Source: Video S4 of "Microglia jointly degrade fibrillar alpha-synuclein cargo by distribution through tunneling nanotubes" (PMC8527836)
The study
The authors give microglia fluorescent alpha-synuclein fibrils and ask how these cells handle them, in culture, in brain slices, in living mice and in human tissue.

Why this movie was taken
It is part of the in vivo test. A 7-month-old male Cx3cr1-GFP mouse received cortical injections of alpha-synuclein labelled with Atto550 (0.5 µl at 0.1 µM per site), then a glass cranial window, and was imaged by 2-photon microscopy under isoflurane after a short recovery. Green: GFP in microglia. Red: alpha-synuclein. Yellow: overlap of green and red in the display. Single panel. The methods give one image every 30 s for time-lapses and 0.3 µm per pixel for the original stacks; the file has no printed clock or scale bar, so playback timing and scale are unconfirmed, as is whether frames are projections or single planes.

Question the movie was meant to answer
How do the microglial processes and the red alpha-synuclein signal behave over time, in relation to the cell body and to any neighbouring cells?

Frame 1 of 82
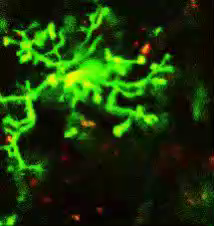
A single cortical microglial cell dominates this living brain volume, its cytoplasm filled with GFP expressed from the Cx3cr1 locus. Microglia are the brain's resident phagocytes: actin-driven processes continually extend and retract through the tissue, and engulfed material normally travels to lysosomes near the nucleus. How long they keep alpha-synuclein is debated: cultured mouse microglia halved internalised fibrils in about 6 h (PMC12758206), while other culture work reports overloaded microglia passing fibrils to neighbours through thin bridges. The experiment asks whether processes and Atto550 cargo move this way in vivo.

The cell may already hold alpha-synuclein. Overlap is strongest on one side of the soma, where a perinuclear endolysosomal store would be expected, and at a swelling in the base of the adjacent main process. That swelling and some bulbous tips show about twice the Atto550-channel signal of most equally GFP-bright cell parts, so they are the likelier internalised or attached deposits. Weak overlap along thin branches follows GFP brightness and is probably mostly bleed-through. Aggregates lying above or below the cell could also give overlap. The arbor remains branched, but the stout processes and bulbous ends suggest a reactive, phagocytic state, plausible after injection and surgery. Several Atto550 deposits lie outside the visible arbor, some close to process tips, so uncollected material probably remains. Neighbouring microglia appear only as fragments at the margins; no bridge to them can be established yet.

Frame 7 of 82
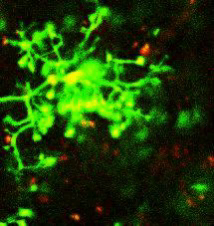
The microglial cell is polarising: its soma stays put while it pushes a broad, bulbous-tipped front from one flank into the tissue beside it. Short processes there lengthen and thicken steadily, and a separate branch adds swollen ends facing the same way, while some tips elsewhere thin or shorten. Marginal GFP fragments of neighbouring microglia also shift or brighten around this territory, suggesting a shared cue. In other work, ATP or ADP from damaged tissue draws processes this way through P2Y12 and actin assembly; a small injury is a plausible but unseen source. The bulbous ends noted earlier may therefore reflect directed outgrowth as much as phagocytosis.

Alpha-synuclein does not obviously set the direction: the extracellular-looking deposits, including the pair just ahead of the front, barely move. Overlap now runs along the front while the perinuclear store persists. Cargo carried outward is possible, but so is bleed-through from thickened GFP-filled tips. No bridge to a neighbour is visible.

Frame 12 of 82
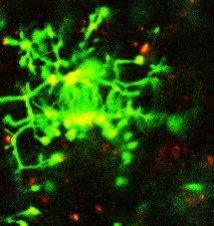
The microglial cell and its neighbours are now converging on a shared spot in the tissue just beyond the broad front. The front advances steadily while the soma stays put, leaving fine strands stretched between them; side tips bend inward, and the lower branch elongates toward the same area. GFP-positive pieces at the far margins, probably neighbours' processes, also shift or point inward, and a row of bulbs brightens beside the gap. Such convergence strongly suggests a diffusible cue from one point, such as ATP from an unseen injury, driving P2Y12-dependent outgrowth. Meanwhile a small bulb near the soma and some rear branches thin or shrink, so membrane and actin may be being redistributed forward.

The advancing front reaches the nearly stationary alpha-synuclein pair, leaving only a small part distinct by the end. The lower branch tip also meets a deposit. Covering or early uptake are both possible; neither internalisation nor transfer to a neighbour is shown.

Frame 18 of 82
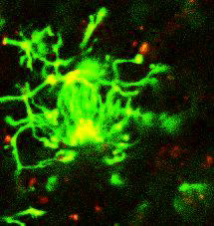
The microglial cell is consolidating its response: the separate bulbs of its front merge into a continuous arc curving around the tissue ahead, then fill the notch and pack into a dense wedge. The soma stays put while the strands behind lengthen, so outgrowth, not migration, carries the front. Flanking tips bend inward, a row of bulbs beside the gap joins into a hook, and neighbouring GFP-positive pieces extend or shift inward, strengthening the case for a focal cue such as ATP. Some bulbs on the far side shrink, consistent with redistribution.

The last distinct part of the alpha-synuclein pair disappears as the front passes over it, at the start of the interval, and overlap then rises where it lay. Engulfment is possible, but GFP reaches display saturation at that site, so simple covering would look the same. At the lower branch, the tip advances past a stationary deposit and curls around it. This could be an early phagocytic cup or simply passage over it; internalisation is not shown. Other deposits near the front barely move. Elsewhere overlap intensifies as GFP-filled tips crowd together, without discrete deposits visibly streaming in, so bleed-through and display saturation look more likely than cargo delivery. No bridge is evident.

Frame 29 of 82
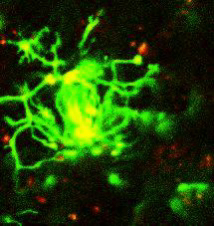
The microglial cell has almost stopped pushing outward and is packing processes around the target it reached. The front's leading edge advances about five times more slowly than in the outgrowth phase, while flanking branches straighten into bundles aimed at it, and the hook of bulbs beside the gap draws toward it. This fits tips closing on a local source, perhaps containing a small injury. Distant processes of the upper arbor thin or shorten, its GFP-filled area falling by about a third, and a marginal process, probably a neighbour's, loses its swelling, consistent with redistribution. Deposits keep their brightness, so a general loss of focus does not explain this.

New overlap patches emerge among the strands between front and soma, then enlarge and partly join the front. They brighten largely in place rather than tracking steadily toward the soma, so swelling or crowding of GFP-filled processes is at least as likely as inward cargo transport.

At the lower branch, the curl around the alpha-synuclein deposit is lost but the deposit remains, weakening the phagocytic-cup reading. Another tip thins away from a deposit in the upper arbor, leaving it behind: contact here did not produce visible removal. No bridge to a neighbour is evident.

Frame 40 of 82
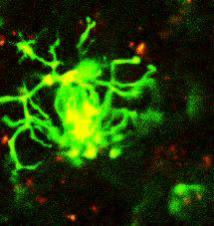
The microglial cell is now concentrating on the reached site and giving up side contacts. The leading edge barely advances, but its elongated bulbs round up and swell, while the overlap patches behind them broaden and join into one mass reaching toward the soma. No separate deposit can be followed through it, so process crowding with bleed-through remains as likely as cargo gathering.

Two contacts test uptake. The lower branch tip had reached an alpha-synuclein deposit beside the front; it thins and withdraws, and the deposit stays behind, clearly Atto550-only once GFP leaves. On the opposite flank, the bulbous tip beside the largest deposit shrinks and loses about a quarter of its overlap signal, while that deposit keeps its brightness. Overlap at such contacts thus came at least partly from processes lying over or against deposits, and neither contact removes one visibly. The bushy upper end also loses fine tips, probably because actin and membrane are being withdrawn.

Two GFP bulbs beyond the front, perhaps neighbours' tips, fade without visibly joining it; retraction or leaving the focal plane could explain this. No transfer is shown.

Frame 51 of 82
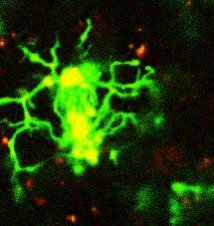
The microglial cell compacts its response across what is probably a skip in the recording. Between frames 41 and 42 it changes as much as it usually does over about five frames, while deposits keep their brightness, so missing time is likelier than a large focus change. Just after this step the perinuclear overlap patch grows more than twofold in area within two frames, then persists, while overlap among the nearby strands fades over the next few frames. Retrograde delivery of alpha-synuclein to endolysosomes could give this order, but no discrete deposit can be followed into the patch. A GFP-rich bulge moving into view, with bleed-through, fits as well, and the true speed is unknown.

The process mass narrows and its front bulbs fuse, while fine flank branches retract, partly across the skip, leaving one smooth strand feeding the bundle. This is probably actin-driven pruning as the cue weakens or its source is covered. A new bulb with little overlap swells ahead of the front, pulls back, then returns. In the upper arbor a swelling sits closer to the soma, either inward-moving cargo or redistributed cytoplasm. The tip beside the largest alpha-synuclein deposit ends thin and mostly without overlap.

Probable neighbouring processes lengthen past nearby deposits, which stay put. The deposits beside the front also remain, and no bridge or transfer is visible.

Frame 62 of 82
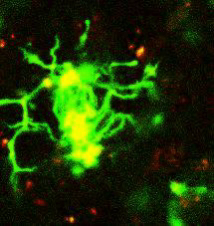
The microglial cell is now holding its process mass in place while remodelling its edges. The front gains little ground: a lobe rich in overlap bulges outward on one flank, beside the smaller GFP bulb ahead, while the lateral strand feeding the bundle thins along with the lower branch. On the opposite side, one branch tip steadily swells into a bulb, then sprouts fine spikes, probably actin-rich filopodia resuming local surveillance. The large alpha-synuclein deposit nearby does not move, so it is not visibly drawn in.

The perinuclear overlap patch shrinks gradually, losing about a third of its area. That weakens a reading of newly delivered cargo: in culture, microglia take hours to clear fibrils (PMC12758206), so a transient GFP-rich bulge or focal shift seems likelier, although redistribution within the cell is possible. The swelling on the upper arbor stays put, so its inward movement has not continued.

A GFP bulb beside the front fades to a tiny overlap spot, probably by retraction, and an isolated bulb sharpens opposite a flank branch. A probable neighbour's process rounds up and shows overlap late, next to stationary deposits, but nothing connects it to the main cell; local contact or bleed-through suffices.

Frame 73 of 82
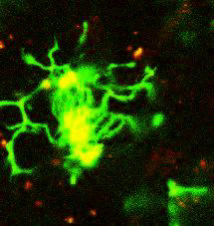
The microglial cell keeps its dense process mass in place but sends a new process out from its front. The small GFP bulb ahead of the front, not the overlap-rich lobe beside it, puts out a tip that advances, pulls back briefly, then advances again into a stalk with a bright end, probably by local actin assembly. This stop-and-go growth suits renewed probing past the reached site better than steady pull from a strong cue. The alpha-synuclein deposit beside its base stays put, so cargo does not appear to drive the outgrowth.

Elsewhere, the bulb that sprouted spikes slims into a fine forked tip, supporting a switch toward surveillance. The side branch loses its trailing end near another deposit, which remains. An isolated GFP bulb facing a flank branch enlarges late, but a gap persists between them.

The probable neighbour changes from a rounded swelling to an angular junction with a longer, continuous arm, and its overlap largely fades. That argues against stable uptake there. In the main cell, the swelling at the process base beside the soma behaves differently: its GFP dims but its overlap stays about three times that of equally GFP-bright parts, as a lasting alpha-synuclein deposit in or against it would. The central overlap broadens slightly, without traceable cargo movement or a bridge.

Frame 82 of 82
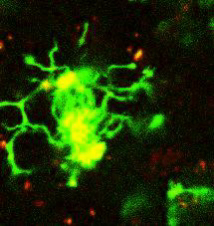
The microglial cell ends the recording still holding its dense process mass, while its edges keep remodelling. The new frontal process stops lengthening much and its narrow tip spreads into a foot with slight overlap, probably local actin-driven expansion. On the flank, parallel strands reduce to a smaller loop and a side branch thins and shortens. A fine twig sprouts from the process base beside the soma and has already shortened again by the end, as in exploratory surveillance.

Overlap in the main mass becomes patchier and the strands toward the soma fill in, with a small patch below the perinuclear one. Inward cargo movement is possible, but no deposit can be followed. The probable neighbour's junction thickens and regains overlap, so overlap there follows GFP thickness, favouring bleed-through over uptake or loss. By contrast, the process base keeps strong overlap although its GFP is no brighter than ordinary branches nearby, so it remains the best candidate for alpha-synuclein held in the cell. The deposit beside the frontal process dims; covering, uptake or focal change could explain this, while most others stay put.

The isolated bulb enlarges and elongates toward the flank branch, but a hazy gap remains. The movie thus shows directed process convergence around a stationary soma, without demonstrated alpha-synuclein transfer.

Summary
Microglia survey brain tissue with actin-driven processes while the soma stays put, and can redirect the whole arbor toward a local signal. If the stated 30 s interval applies (unconfirmed), the movie lasts at least 40 min; it probably skips time between frames 41 and 42, so later times are minimum values. At frame 1 the cell is branched, with swollen tips and a perinuclear overlap patch. By frame 12 (about 5.5 min) processes from one flank form a bulbous front, and neighbouring GFP-positive pieces also shift toward that area. A diffusible cue such as ATP acting through P2Y12 would explain this, since blocking P2Y12 prevents process attraction to ATP in brain slices (PMC5783715), but its source is unseen. By frames 18–29 (8.5–14 min) the front becomes a dense wedge and its advance slows about fivefold. By frame 40 (19.5 min) side branches withdraw and overlap patches merge behind the front. By frame 51 (25 min or more) the cell has compacted, and it then holds this mass; between frames 62 and 82 it extends a new frontal process in stop-and-go steps. The perinuclear patch enlarges just after the skip, then shrinks but persists. Most separate alpha-synuclein deposits barely move relative to the tissue.

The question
The movie answers this partly. Process behaviour is clear: outgrowth converges beside a stationary soma (frames 1–18), then consolidates, and side branches retract (frames 29–82). Alpha-synuclein behaviour is less clear. Most separate deposits stay in place, and one remains after the lower branch tip leaves it (frames 31–40). The pair ahead of the front is covered by frames 13–14 and is not seen separately again, so it is the best candidate for uptake, but masking by GFP-filled processes is equally possible. Most overlap in the wedge lies where GFP saturates the display, so bleed-through cannot be excluded there. The exception is a swelling at the process base beside the soma: its overlap persists throughout and, at the end, is about three times that of equally GFP-bright parts. It probably marks alpha-synuclein held in or against the cell from the start. No deposit can be followed to the soma. Neighbours show only fragments; no bridge or transfer is visible.

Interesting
1. A focal target other than the visible deposits. Processes and probable neighbours converge while most deposits attract little response. A companion field, apparently from the same session, also contains deposits and shows a transient sheet-like extension but no comparable wedge, so the trigger is probably local. If 0.3 µm and 30 s apply, the front advances at about 1.7 µm per minute up to frame 19, matching the 1.7–2.5 µm per minute reported toward laser-damaged spots in acute windows in awake mice (PMC6513965). An injury signal, perhaps from surgery or the laser, may outrank aggregate clearance. Convergence: fairly sure; cause: unsure. Test: P2Y12 blockade, lower laser power, vehicle injections and an ATP sensor.

2. Contact without clearance. The lower branch abandons a deposit by frame 40. Another bulbous tip beside the largest deposit shrinks and loses much of its overlap (frames 29–51), leaving the deposit in place. The aggregates may lack an "eat-me" signal or be too large, or depth may separate them. Moderately sure. Test: 3D stacks with a pH-sensitive alpha-synuclein label, comparing aggregate sizes and receptor blockade.

3. A possible arbor budget. The bushy upper arbor loses about two thirds of its GFP-filled area as the front builds up and packs (frames 1–40), and more than four fifths by frame 82. Deposits keep their brightness for most of this time, so general defocus is unlikely. Limited membrane and actin may be reallocated, reducing surveillance elsewhere; but loss continues after the front stops growing, so some retraction may be independent. Fairly sure of pruning; reallocation is a guess. Test: measure total cell volume in 3D with membrane and actin reporters.

